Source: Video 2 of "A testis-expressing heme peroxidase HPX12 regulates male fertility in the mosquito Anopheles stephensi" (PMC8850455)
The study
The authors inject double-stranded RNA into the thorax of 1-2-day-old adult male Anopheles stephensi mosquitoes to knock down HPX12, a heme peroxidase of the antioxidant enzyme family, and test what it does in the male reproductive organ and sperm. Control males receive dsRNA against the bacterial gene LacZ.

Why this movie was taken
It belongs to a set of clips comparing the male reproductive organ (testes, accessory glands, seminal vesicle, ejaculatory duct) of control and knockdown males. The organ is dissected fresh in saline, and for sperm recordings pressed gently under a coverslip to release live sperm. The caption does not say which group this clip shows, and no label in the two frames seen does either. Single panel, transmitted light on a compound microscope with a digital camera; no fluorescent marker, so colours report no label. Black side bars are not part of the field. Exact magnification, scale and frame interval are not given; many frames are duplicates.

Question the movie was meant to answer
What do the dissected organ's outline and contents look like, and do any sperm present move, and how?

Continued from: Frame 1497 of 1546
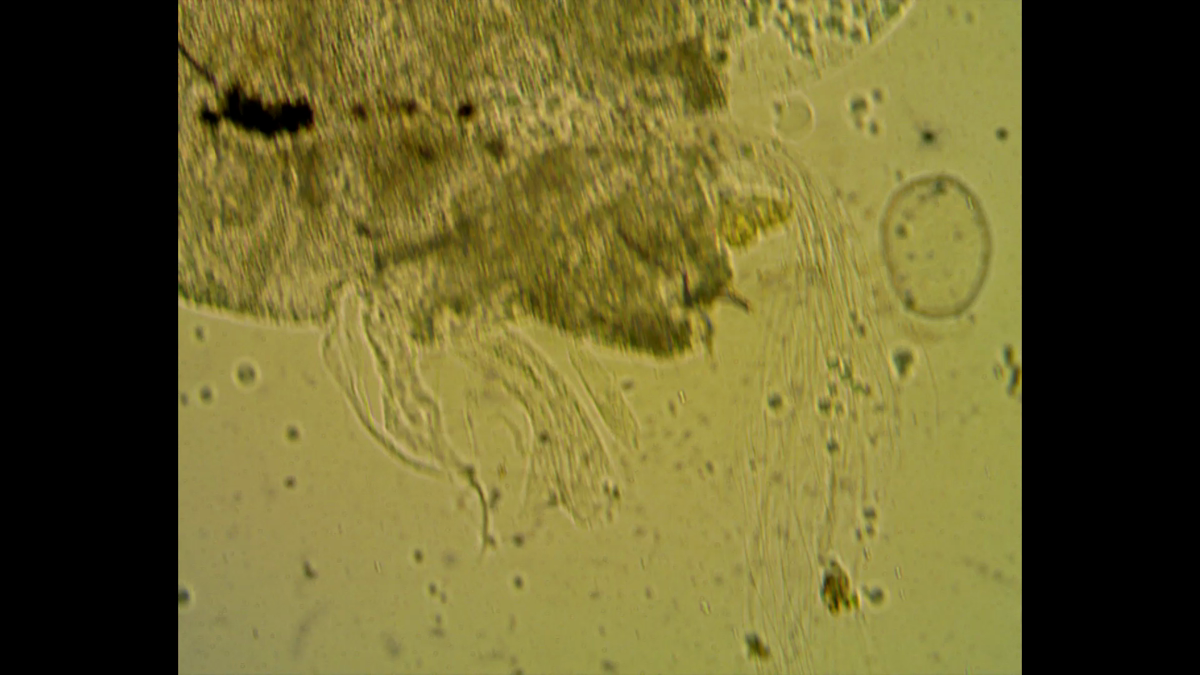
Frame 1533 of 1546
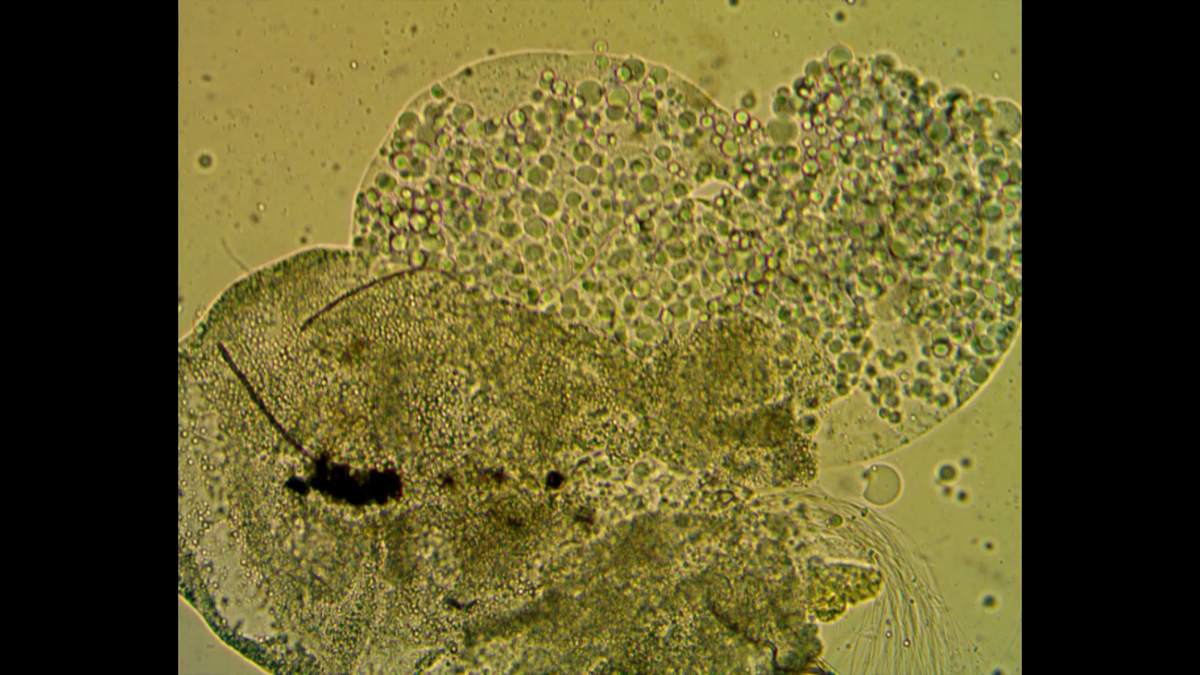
The tract and its released sperm are still passive, carried under the lens in the largest sweep of the film, more than half the height of the view, which slackens once and then speeds up. The black clump, torn margin and yellow-brown lobe keep their spacing, without visible contraction or fresh emptying.

The move shows the organ's other side. A rounded mass packed with fine, even granules adjoins a sac crowded with much larger globules, some pressed against each other. A thin, smooth membrane stands clear of the globules in places, so this sac is only partly filled or has probably taken up saline. Stored accessory gland secretion would fit; fat body lipid or swollen germ cells remain possible. Many saline droplets may have leaked from it.

The sperm sheaf narrows into the notch between these two masses, supporting an anchored origin. A second dark tube travels with the tissue and thins to a paler thread, fitting trachea. No tail shows a travelling bend, but blur hides most of the interval.

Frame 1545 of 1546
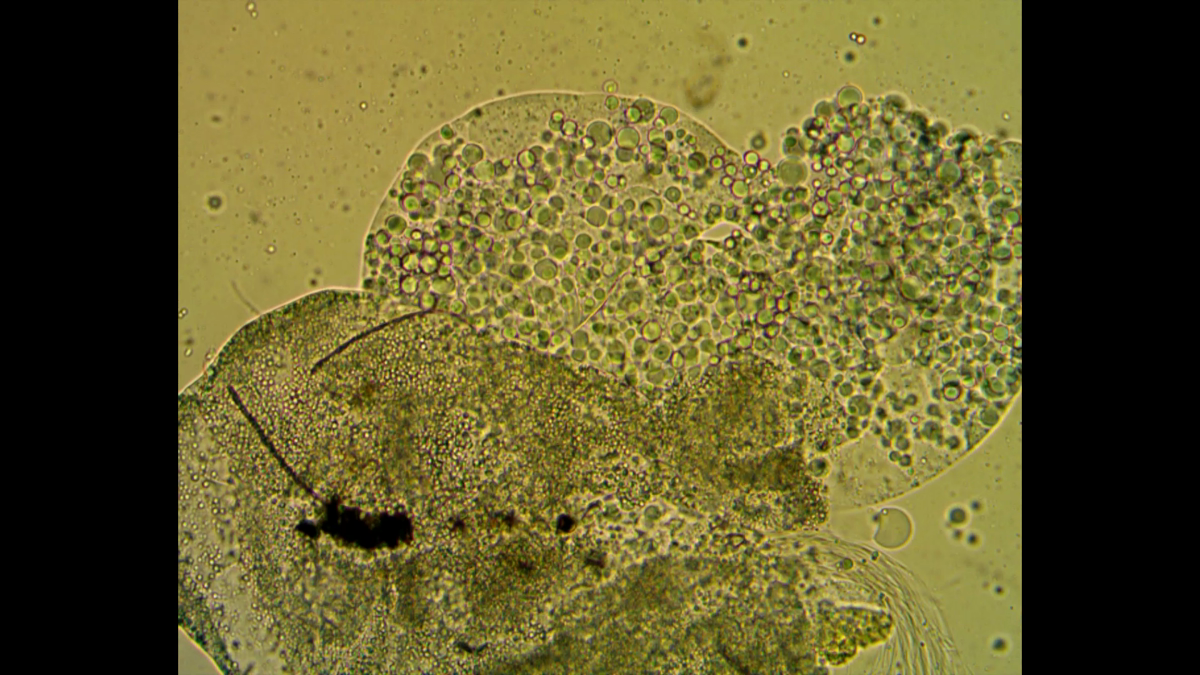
The tract and its released sperm end as they have been throughout: passive, carried once more under the lens as the last sweep slows almost to a stop. The black clump, both dark tubes, the sac and the saline droplets share nearly the same displacement, without visible contraction or fresh emptying. The tissue granules, now free of blur, are round grains packed as before.

The globules keep their neighbours through this move, so they are probably jammed together or held in a viscous secretion. The sac's smooth membrane is clear around the dome and the opposite lower margin, but globules bulge bare along part of the upper edge. The membrane may be torn there, a plausible source of the saline droplets, or simply pressed against them.

The arched sheaf shows no travelling bend, but only three distinct images fall here and the field moves between them. Across the movie, long sperm are present but none visibly swims; anchoring and sampling leave weak or rapid beating unresolved, and nothing identifies the treatment group.

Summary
In the male mosquito tract, long thread-like sperm are made in the testes and stored in the seminal vesicle, and accessory gland secretion joins them at mating. Here the organ is already ruptured at frame 1, with a sheaf of presumed sperm anchored in the broken tissue and splaying into saline. Real time is unknown, so I can give only frame numbers; a new image arrives only about every sixth frame. The tissue shows no contraction, only slow one-way creep by less than a granule's width (frames 7-175, 1111-1429). Its large displacements (frames 385-493, 613-697, 817-829, 1453-1545) are whole-preparation moves. The sheaf moves on its own only once clearly: around frames 55-67 it swings sideways as one hinged bundle. Outlying filaments are exposed from about frame 477, including one folded loop that keeps its curve through frame 1021 while a drifting droplet crosses both its limbs. Free droplets drift from the opening frames, most widely at frames 1111-1429, probably in a weak current, which undercuts the suspicion that beating tails pushed them. Frames 1533-1545 reveal a finely granular mass beside a sac of large globules. The sac was out of view through the middle of the movie, so leakage then could have been missed.

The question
The movie answers this partly. The organ's shape and contents are shown well: torn wall and strips with the sheaf (frames 1, 413), splayed sperm ends (625, 1021), granular mass and globule-filled sac (1545). Presumed sperm are abundant, but none visibly swims or carries a travelling bend, most convincingly in the steady stretches at frames 703-811 and 1111-1429. The loop's limbs hold within about one pixel, whereas in another clip of the set (Supplementary Video 3) loose looped filaments shift by up to about five pixels, so such movement could have been seen; whether it is beating or drift there is not settled. This argues against vigorous motility but does not prove immotility: anchoring, focus, sparse sampling and small rapid waves limit the test. In *Culex*, trypsin activates sperm motility, and trypsin-like proteases are expressed in the accessory glands (PMC6468485), so these could also be alive but not activated. The treatment group is unstated, so no effect of HPX12 can be inferred.

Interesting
First, the fine granules and large globules occupy adjoining compartments (frame 1545). They could be different secretions, secretion that has coalesced after saline entry, or fat body lipid. I am confident of the difference, not its identity. Neutral-lipid dye, seminal-protein antibodies and dissection in matched osmolarity would separate these.

Second, the folded filament holds its loop with few neighbours, even as a droplet passes across it (frames 697-1021). It could be a quiescent, dead, osmotically damaged or glass-stuck sperm, and the droplet may pass at another depth. The stable shape is fairly certain; the cause is open. High-speed imaging with live/dead dye, before and after adding accessory gland extract, would test it.

Third, a pale rounded body lies beside the notch where sperm emerge from about frame 1500 on, whereas frames 1-413 show only a pale, thin-walled bulge nearer the tissue. It may be a membrane bleb or leaked fluid, released or swollen while out of view. I am unsure, because focus differs. Continuous imaging of the notch with a membrane dye would show whether it forms there.

